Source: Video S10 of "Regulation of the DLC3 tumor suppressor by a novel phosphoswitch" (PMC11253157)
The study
DLC3 is a GTPase-activating protein that switches off Rho GTPases. The authors study how its binding to membranes is controlled and whether it has a role in Rho signalling during cell division, using cultured human MCF7 breast cancer cells.

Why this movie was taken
To follow active Rho through a division in cells depleted of DLC3. MCF7 cells stably expressing GFP-AHPH, an anillin-derived biosensor for active (GTP-bound) Rho, were transfected with DLC3 siRNA #2 and filmed live 72 h later. Left panel: GFP-AHPH (green). Right panel: merge with SPY555-tubulin (red, microtubules) and SPY650-DNA (blue). The authors used the tubulin and DNA dyes to align divisions in time and to recognise the midbody, the bridge between daughter cells. One representative division is shown. Spinning disk microscope, 40x objective. Printed clock hh:mm, 00:00 to 03:30; 43 frames, so about 5 min apart if evenly spaced. Scale bar 10 µm.

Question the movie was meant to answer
Where is the active Rho signal in a dividing cell depleted of DLC3, and does its distribution or extent change over time?

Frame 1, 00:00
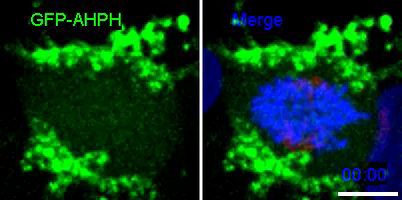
This MCF7 cell is about to divide, and dividing depends on switching Rho on in the right place and then off again. In animal cells generally, Rho-GTP drives cortical actomyosin: it helps the cell round up in mitosis, then concentrates at the equator after anaphase, where Ect2, recruited through centralspindlin on midzone microtubules, activates it to build the contractile ring. GAPs such as DLC3 return Rho to its GDP-bound form, so depleting DLC3 could leave active Rho too strong, too widespread or too long-lived, including at the midbody. GFP-AHPH binds Rho-GTP and so reports where it accumulates.

The cell is now in early mitosis, probably prometaphase. Its chromosomes are condensed into a ragged mass with projecting arms, not yet a tight plate, and tubulin gathers at two opposite sides of it, consistent with forming spindle poles. The neighbours keep smooth interphase nuclei. AHPH is dim and diffuse in the cytoplasm but intense in knobbly clusters along two opposite margins, roughly facing the poles. These look like blebs or folded membrane at cell edges, so some of the brightness may be piled-up membrane, and some may belong to neighbouring cells. No equatorial Rho zone is present, as expected before anaphase. Whether the marginal signal reflects DLC3 loss cannot be judged without the control.

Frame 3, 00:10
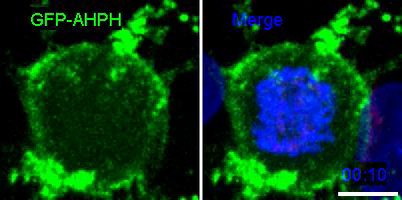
The cell rounds up while its chromosomes probably start to part, and its active Rho reporter now outlines the cortex. At 00:05 the knobbly membrane along the upper margin was still there; by 00:10 most of it has given way to a smooth, curved edge with a thin, uneven AHPH rim around nearly the whole cell, while fine strands, probably retraction fibres, still tie it to its surroundings. In other cells, Rho-GTP drives mitotic rounding through ROCK and myosin II, so a cortex-wide signal fits this stage. Rounding also makes the cell taller, so the optical section may simply now cut its side wall more cleanly.

The brightest clusters persist at two sites on or outside the rounded outline, which favours folded membrane or neighbouring cells over a Rho zone belonging to this cell.

The spindle keeps its axis: faint tubulin still caps the chromatin on the same two sides, about 10 µm apart, with fibres running between them. Along this axis the chromatin stays nearly 15 µm long, but across it shrinks from about 19 to 13 µm and takes on a waist. This fits the first moments of anaphase, with the two sets still overlapping, better than a plate forming. No AHPH zone yet marks the equator.

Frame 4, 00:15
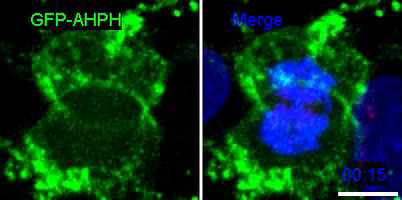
The cell is well into anaphase and has begun cytokinesis. Its chromatin has split into two masses, with faint tubulin in the gaps between them, and both flanks pinch inward at about that level. AHPH lines the pinched flanks and joins them as a thin arc across the cell, while the rim over the upper pole has dimmed and broken into puncta. This fits Rho-GTP shifting from the whole cortex to an equatorial zone, probably through Ect2 on midzone microtubules, to drive actomyosin constriction. The arc bows over one chromosome mass, so it is probably furrow membrane seen obliquely in a tilted division; doubled membrane could add to its brightness.

Chromatin still appears to link the masses, but tilt could make them overlap, so this is not proof of a bridge. Furrowing within five minutes supports reading the waisted 00:10 chromatin as early anaphase. The masses have parted along the axis the spindle already had. DLC3 depletion has not prevented furrow initiation here. The brightest clusters remain away from the furrow.

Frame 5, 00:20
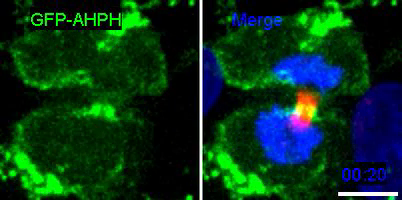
The furrow has closed most of the way in five minutes, and the two daughters are now joined by a short bridge packed with microtubules. Tubulin, barely visible before, forms a stout bundle between the chromatin masses, about 7 µm long and 3 µm thick. The closing ring has probably gathered midzone microtubules together, although the bundle may also have come into focus. It looks like an early, still thick midbody.

AHPH is now concentrated across the middle of this bundle and spreads sideways along the adjoining edge of the lower daughter. This fits Rho-GTP staying with the shrinking contractile ring, though folded membrane may add signal. A second AHPH strand lines the upper daughter's facing edge on one side of the bridge, clearly brighter than that cell's outer rim, so reporter remains on both freshly ingressed surfaces. It may be leftover furrow cortex or a fold. Elsewhere the daughters carry only a thin, patchy rim, apart from the persistent bright clusters at their outer margins.

Clear space now separates the chromatin masses, so the link at 00:15 was probably overlap or late separation rather than a persistent bridge. DLC3 depletion has not blocked ingression here; whether Rho switches off at the midbody remains to be seen.

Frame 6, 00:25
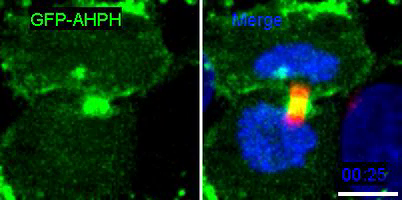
The daughters are leaving mitosis while active Rho reporter gathers at the bridge between them. AHPH, which at 00:20 trailed sideways along the lower daughter's edge, is now a brighter, compact zone around the middle of the microtubule bundle, with AHPH-poor tubulin on either side. It extends slightly beyond the bundle's width, as expected for a contractile ring maturing into a midbody ring. Midzone-bound Ect2 could still be supplying Rho-GTP there, although doubled membrane and the probe's anillin-derived lipid or septin binding may add signal.

Elsewhere the daughters are relaxing: they spread outward, the lower one's rim has faded into diffuse cytoplasmic signal, and its bright outer cluster has shifted outward with its margin. Flattening could also thin the rim optically. The lower chromatin has grown larger and paler, consistent with decondensation. A small AHPH spot near the upper nucleus may be a vesicle or membrane fold.

Strong midbody Rho is normal this early, so it does not yet reveal a DLC3 effect; its persistence would be more informative.

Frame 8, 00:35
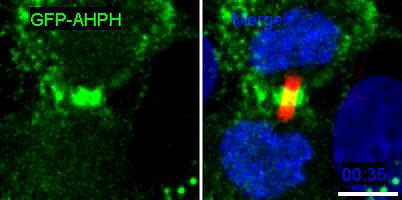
The daughters are moving from furrowing into early midbody maturation, and the active Rho reporter stays at the bridge. The microtubule bundle has slimmed slightly, while AHPH remains a bright central band that now projects clearly on both sides, with AHPH-poor tubulin beyond it toward each daughter. This arrangement fits a ring of Rho-GTP and anillin-rich cortex encircling compacted midzone microtubules, although the probe's lipid or septin binding could also hold it there.

The AHPH strand along the upper daughter's edge briefly joined the bridge at 00:30, then became irregular folds beside it. These are probably leftover furrow membrane or ruffles at the new daughter-daughter boundary, so they do not demonstrate a wider Rho zone.

Both nuclei have moved away from the bridge, and the upper one has swelled, consistent with spreading and mitotic exit. The upper daughter's periphery has become punctate, perhaps through ruffling or a changed focal section. Ten minutes of persistence is still too short to show defective Rho inactivation.

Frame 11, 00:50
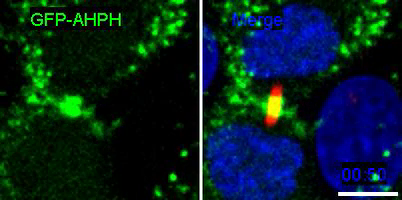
The bridge is maturing into a slimmer midbody, and its active Rho reporter has stayed there. The microtubule bundle has thinned steadily and shortened slightly, consistent with tighter packing and loss of microtubules. The AHPH band has narrowed with it and projects less on either side, as expected if the ring keeps drawing in around its core. The band has not shortened along the bridge, so the AHPH-poor tubulin arms are now shorter; a change in tilt could contribute.

AHPH strands reach from the bridge along the daughter-daughter boundary, but they change shape between frames and look more like membrane folds than a stable Rho zone. The upper daughter's margins carry coarser, brighter puncta, whereas the lower daughter remains mostly diffuse. These could be ruffles or vesicles; DLC3 acts on endosomal membranes in other work, but nothing here identifies them.

Both nuclei are still spreading. Midbody AHPH has now persisted for 25 minutes after compacting, which still needs the control for comparison.

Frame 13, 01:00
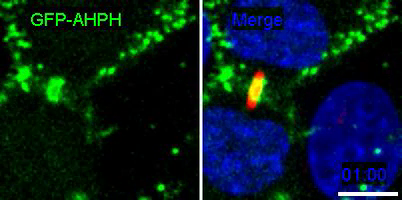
The midbody keeps compacting, and its active Rho reporter is now redistributing along it rather than switching off. The microtubule bundle has become slimmer and slightly shorter, while the AHPH zone has narrowed and stretched along its axis from about 3.3 to 3.9 µm, or from about half to roughly two-thirds of the bundle, leaving short AHPH-poor tips. At 01:00 AHPH looks slightly weaker over the core than along the flanks, as expected if it lies on the membrane sleeve around the microtubules. In dividing HeLa cells the anillin collar normally lengthens and narrows in the same way, to about 3.6 µm, through its PH-domain recruitment of septins (PMC3909275). The change therefore probably marks ordinary bridge maturation reported by an anillin-derived probe; spreading of Rho-GTP along the sleeve remains possible, and tilt could mimic part of it.

The strands that tied the bridge to neighbouring folds have weakened or detached, supporting the view that they were membrane folds rather than a Rho zone. The upper daughter's free edge has straightened into a row of puncta as the pair shifts together.

Persistence since 00:25 is now 35 minutes. Lengthening is not itself a sign of DLC3 loss: a control-siRNA cell filmed the same way also stretches its band, from about 2.6 to 4.0 µm.

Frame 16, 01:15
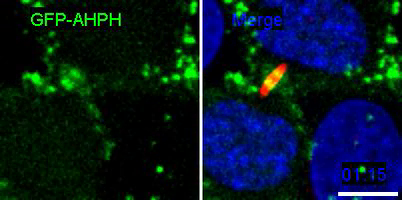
The midbody is starting to lose its concentrated active Rho reporter while its microtubule bundle stays intact. From 01:05 to 01:15 the compact AHPH zone dims and breaks into uneven patches with a faint haze on either side, so tubulin increasingly dominates the overlap. Tubulin stays sharp and nearby AHPH puncta stay bright, which argues against bleaching or general defocus. Rho-GTP is probably falling or dispersing along the bridge membrane, although lost anillin-like lipid or septin binding, or the bridge turning, could contribute. This is the first sign of decline, about 50 minutes after compaction, so DLC3 depletion has not locked the signal at its early level; other GAPs or reduced Ect2 input could explain that.

The bridge has rotated at nearly constant length as the upper daughter shifts sideways relative to its sister, suggesting a stiff bundle reoriented by daughter movement. That daughter's row of edge puncta has retreated from the bridge and gathered farther out, consistent with membrane remodelling. Abscission is not evident.

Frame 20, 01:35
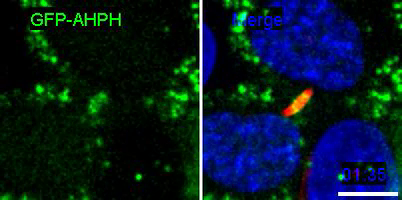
The midbody continues to lose active Rho reporter, more slowly, and keeps a reduced central pool. AHPH over the bundle falls by roughly a further sixth from 01:15, mostly by 01:25 to 01:30, then holds to 01:35. It looks most diffuse at 01:20 and forms a more compact patch by 01:25, but this patch is a regrouping rather than a recovery, since the total over the bundle is still falling. Tubulin-rich tips remain. The field as a whole does not dim, so bleaching or defocus is an unlikely cause. Residual Rho-GTP could reflect continued activation balanced by GAPs, but the probe's anillin-like binding to midbody lipids or septins could also retain it.

The bundle keeps nearly the same length, about 6.3 µm, while it swings, bows slightly at 01:30 and straightens again. It is probably being pushed by the moving daughters, whose nuclei now lie close to both its ends. No gap marks abscission.

Peripheral puncta keep regrouping, and the strand bordering the lower daughter has broken into sparse spots, consistent with changing membrane folds or vesicles. Seventy minutes after compaction, persistence still needs the control before it can be attributed to DLC3 loss.

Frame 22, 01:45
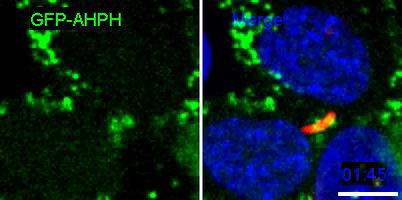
The midbody still holds active Rho reporter, while its microtubule bundle is carried out from between the daughter nuclei and curves. AHPH weakens over the bundle at 01:40 and returns to its 01:35 level by 01:45. Other puncta, the DNA and the tubulin all dim and recover too, so this dip is a focus change rather than a pulse of Rho activity, and it supports a plateau over steady shutdown.

At 01:45 AHPH sits in patches along both flanks, biased toward the upper daughter's half, while the lower daughter's end remains tubulin-rich. This fits reporter on the membrane sleeve around the core, with Rho-GTP or anillin-like lipid and septin binding holding it there; the curve or tilt could exaggerate the asymmetry. A fainter AHPH patch beside the bridge, near the neighbouring cell, is probably a membrane fold.

The bundle shifts about 5 µm toward the neighbouring cell. Both daughter nuclei move the same way but only about 1.7 µm, so the upper one trails behind rather than closing on the bridge. Traction or reshaping by the daughters probably swings it, though the forces are not visible. No gap is obvious, so abscission is still not evident. The upper daughter's edge puncta merge into a brighter cluster, again consistent with membrane remodelling.

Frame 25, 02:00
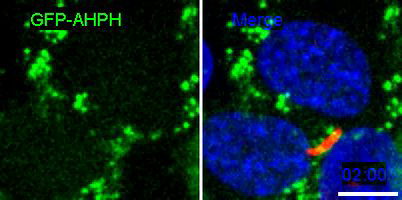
The midbody is again losing its concentrated active Rho reporter over the microtubule core, while the bundle itself stays continuous. AHPH covers much of the bundle at 01:50, but by 01:55 and 02:00 the core is more tubulin-dominated, leaving weak patches and a brighter spot beside the upper daughter's end. Puncta elsewhere stay bright, so general bleaching or defocus is unlikely. Rho-GTP may be declining or moving onto adjoining membrane, but release of anillin-like lipid or septin binding would look similar, and the change is small.

AHPH strands now run from the bridge along the border between the lower daughter and its neighbour. They probably mark cell-edge folds coming into contact with the bridge, so they are weak evidence that Rho itself has spread.

The bundle steepens by 01:55 and partly swings back. At just over 7 µm it is slightly longer and slimmer than at 01:45, which fits the start of stretching, though a change in tilt could contribute. No gap marks abscission, about 95 minutes after compaction.

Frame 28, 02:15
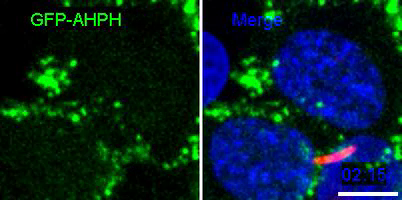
The midbody is keeping only a weak, patchy pool of active Rho reporter, while its microtubule bundle stays continuous and lengthens. AHPH spreads along the bundle and adjoining folds at 02:05, brightens near the lower daughter's end at 02:10 and is mostly a low haze by 02:15. This looks like fluctuation around the reduced level rather than clean shutdown. Residual Rho-GTP or anillin-like lipid and septin binding could maintain it.

The bundle grows from about 7.3 to 8.2 µm in this quarter of an hour, so the bridge is probably being drawn out as the daughters move, unless it is only tilting into the optical plane. It swings again and now overlaps the neighbour's nucleus, so it probably passes above or below that cell; this overlap exaggerates the apparent AHPH loss in the merge. Both daughter nuclei shift in the same direction, suggesting that cell movement is still turning the bridge.

Away from the bridge, puncta line the border above the lower daughter's nucleus and regroup into a dense cluster beside the upper daughter, probably as membranes fold where crowded cells meet. Abscission is still not evident about 110 minutes after compaction.

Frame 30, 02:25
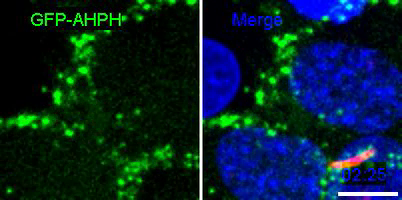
The midbody regains some active Rho reporter, again as patches rather than the compact band seen early on. At 02:20 AHPH is sparse over the middle of the microtubule bundle and brighter near its ends; by 02:25 patches extend along much of its length and continue into folds beside the lower daughter. This supports a fluctuating residual pool over final shutdown. Renewed Rho-GTP, lipid- or septin-bound probe, or folds shifting over the bridge could each explain it.

The bundle steepens, then swings back and bends at similar length without a gap, so abscission is still not evident two hours after compaction. Both daughters and a neighbour shift the same way, so group movement or stage drift probably carries the bridge along.

The upper daughter's dense AHPH cluster breaks up into a chain of puncta along its margin, with diffuse cytoplasmic signal behind them. That supports a folded cell edge opening out as the daughter reshapes, rather than a fixed Rho domain.

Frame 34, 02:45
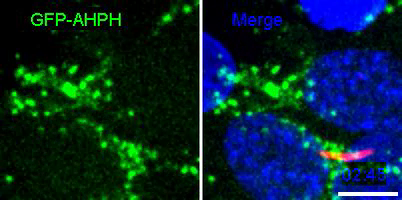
The midbody core stays largely tubulin-dominated while the daughters continue to reshape around it. The AHPH patches seen over the bundle at 02:25 linger toward its two ends at 02:30 and have largely faded by 02:35. From 02:40 a dense group of puncta on the lower daughter's border crosses the bundle, and by 02:45 it supplies most of the overlap at that daughter's half. This again looks more like cell-edge membrane meeting the bridge than renewed Rho activation, though local Rho-GTP cannot be excluded. The bundle bends into an S at 02:35, then relaxes to a shallow curve of about 9 µm, slightly longer than at 02:25. No gap appears, so abscission is still not evident 140 minutes after compaction.

The upper daughter probably pushes a protrusion toward the neighbouring nucleus: its edge puncta spread outward, fastest between 02:30 and 02:35, with diffuse cytoplasmic signal among them, then gather around a bright central cluster as some overlap that nucleus. Membrane ruffling or local Rho-GTP could produce these puncta, and vesicles remain possible. Their rapid rearrangement argues against a fixed Rho domain.

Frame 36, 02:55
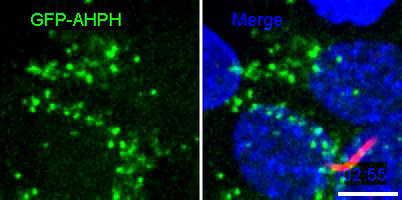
The midbody bundle is bending more sharply while carrying little active Rho reporter. It changes from a shallow curve to a distinct elbow near the lower daughter, with its far arm swinging upward, and it lengthens to about 9.5 µm. The bundle's near end shifts 2 to 3 µm, farther than the lower daughter's nucleus, so the nucleus is not simply squeezing it. Bending while lengthening fits a flexible bridge drawn out and levered by cell movement better than one compressed end to end, though these forces are not visible. No gap marks abscission, about 150 minutes after compaction.

As the dense puncta on the lower daughter's border loosen, AHPH fades from much of the bundle, leaving weak overlap mainly at that daughter's end. This supports the earlier reading that folded cell-edge membrane caused much of the 02:45 signal, though a small Rho-GTP or lipid-bound probe pool may remain.

The upper daughter's protrusion is probably withdrawing: its bright central cluster breaks up by 02:50, and by 02:55 puncta have largely cleared the neighbour's nucleus and gathered nearer its own. Focus may contribute, but shifting membrane folds or vesicles fit better than a stable Rho domain.

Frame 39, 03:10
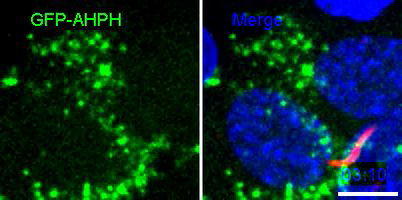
The midbody is again associated with some active Rho reporter, but as a strand continuous with the lower daughter's cell border rather than a separate ring. From 03:00, AHPH puncta reach across the middle of the bundle, and by 03:10 they form a branched line joining a brighter, denser row around that daughter's lower side. Folded membrane at this crowded contact probably explains most of the overlap, though local Rho-GTP or lipid-bound probe could contribute. The bundle straightens at 03:00, then bends back into an elbow and a shallow S. It is now slightly over 10 µm long and thin, so the bridge is probably still being drawn out. It has no gap, and abscission is still not evident about 165 minutes after compaction.

The upper daughter's puncta spread over a wider patch, while a bright cluster condenses beside its nucleus, consistent with continued edge remodelling. Another compact AHPH cluster travels outward with the departing neighbour's nucleus, so some puncta I assigned to the upper daughter's protrusion may belong to that neighbour.

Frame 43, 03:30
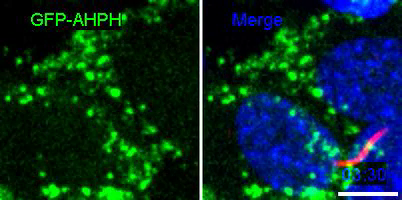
The daughters end the movie still joined by a continuous microtubule bundle, about 185 minutes after compaction, with only weak active Rho reporter at the bridge. The bundle keeps its shallow S shape and reaches about 11 µm, roughly 0.7 µm longer than at 03:10. The AHPH strand crossing it has loosened into separate puncta, leaving a small patch between the middle and the upper daughter's end. This residue could be Rho-GTP, lipid- or septin-bound probe, or overlapping membrane.

The upper daughter's edge reshapes faster: its puncta blur into a band at 03:15 and a sheet-like patch at 03:20, then resolve into a slanted row by 03:30. This fits a ruffle folding and reopening, partly seen through focus. The cluster near the departing neighbour also splits, arguing against a fixed Rho domain.

Overall, AHPH moves from cortex to furrow to compact midbody band, then falls to a fluctuating remnant. A control-siRNA cell filmed for the same time also ends with an uncut bundle and a residual AHPH patch, so neither feature alone points to DLC3 loss.

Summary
Active Rho normally drives actomyosin rounding, builds the cleavage ring and must then be switched off by GAPs. In this DLC3-depleted cell, the reporter AHPH was bright in marginal clusters at 00:00 and formed a thin rim around the rounded cell at 00:10, when the chromatin was probably entering anaphase on an unchanged spindle axis. By 00:15 the chromatin had separated and AHPH lined the ingressing flanks. At 00:20 a short microtubule bridge joined the daughters, and by 00:25 AHPH was a compact band around its middle, probably a ring of Rho-GTP outside the packed microtubules. The bridge thinned, and AHPH spread along it by 01:00, then dimmed and broke up at about 01:15. It kept falling until about 01:30, after which a weaker, fluctuating pool remained (02:25), increasingly hard to separate from cell-edge membrane, while the daughters spread and rebuilt their nuclei. The bundle shortened from about 8 µm (00:35) to 6.3 µm (01:35), then lengthened steadily to about 11 µm at 03:30 while thinning from about 1.7 to 1.2 µm, so it was probably stretched. At 03:30 it was curved and continuous with little AHPH, and no abscission had been seen.

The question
The signal lies at the margins and rim before anaphase (00:00 to 00:10), at the furrow (00:15), then in a compact midbody band (00:20 to 00:35). Its distribution changes: AHPH lengthens along the bridge by 01:00, declines from 01:15 and persists as weak patches to 03:30. Later patches, especially at 02:45 and 03:10, are ambiguous because puncta at cell borders overlap the bundle. The control-siRNA film shows the same sequence. Its band also lengthens, from about 2.6 to 4.0 µm, and its bridge also stays uncut to 03:30. The differences are modest: the DLC3-depleted band is wider across the bridge (about 4.2 versus 3.2 to 3.7 µm early on), around a thicker bundle, and dims about 50 minutes after the bundle first appears, against about 35 in the control. That direction fits broader, longer Rho activity without DLC3, but it is one cell each, with the early signal near the display maximum. More cells, measured against furrow closure, are needed. AHPH's possible lipid or septin binding also limits its reading as Rho-GTP.

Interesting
1. AHPH extends from a central band along the bridge before fading (00:25 to 01:15). In HeLa cells the anillin collar lengthens and narrows similarly through septin recruitment (PMC3909275), so this may be normal maturation rather than spreading Rho. I am confident of the spread, which the control shares, less of its cause. Test with a Rho-binding-dead AHPH, a septin marker and z-stacks in control and DLC3-depleted cells.

2. The bundle bends, swings and grows by about 70% from 01:35 without parting. The control bundle also lengthens late, but less, from about 6.5 to 8.5 to 9 µm. Moving daughters may pull on a flexible bridge, and high bridge tension delays abscission in HeLa cells (PMC9730121). I am confident of the apparent lengthening, less of its cause, since tilt could add to it. Test with 3D tracking, laser cutting of the bridge, and longer filming with an ESCRT-III marker.

3. Bright AHPH puncta persist and regroup at cell borders throughout, often outshining the midbody later on. They may be membrane folds, endosomes or active Rho at contacts; other work links DLC3 to adherens junctions and endocytic traffic. Control cells also have bright edges, so these are not clearly a DLC3 effect. I am confident of the remodelling, but not of their identity. Test with E-cadherin, membrane and endosome markers, Rho inhibition, and rescue with active or GAP-dead DLC3.

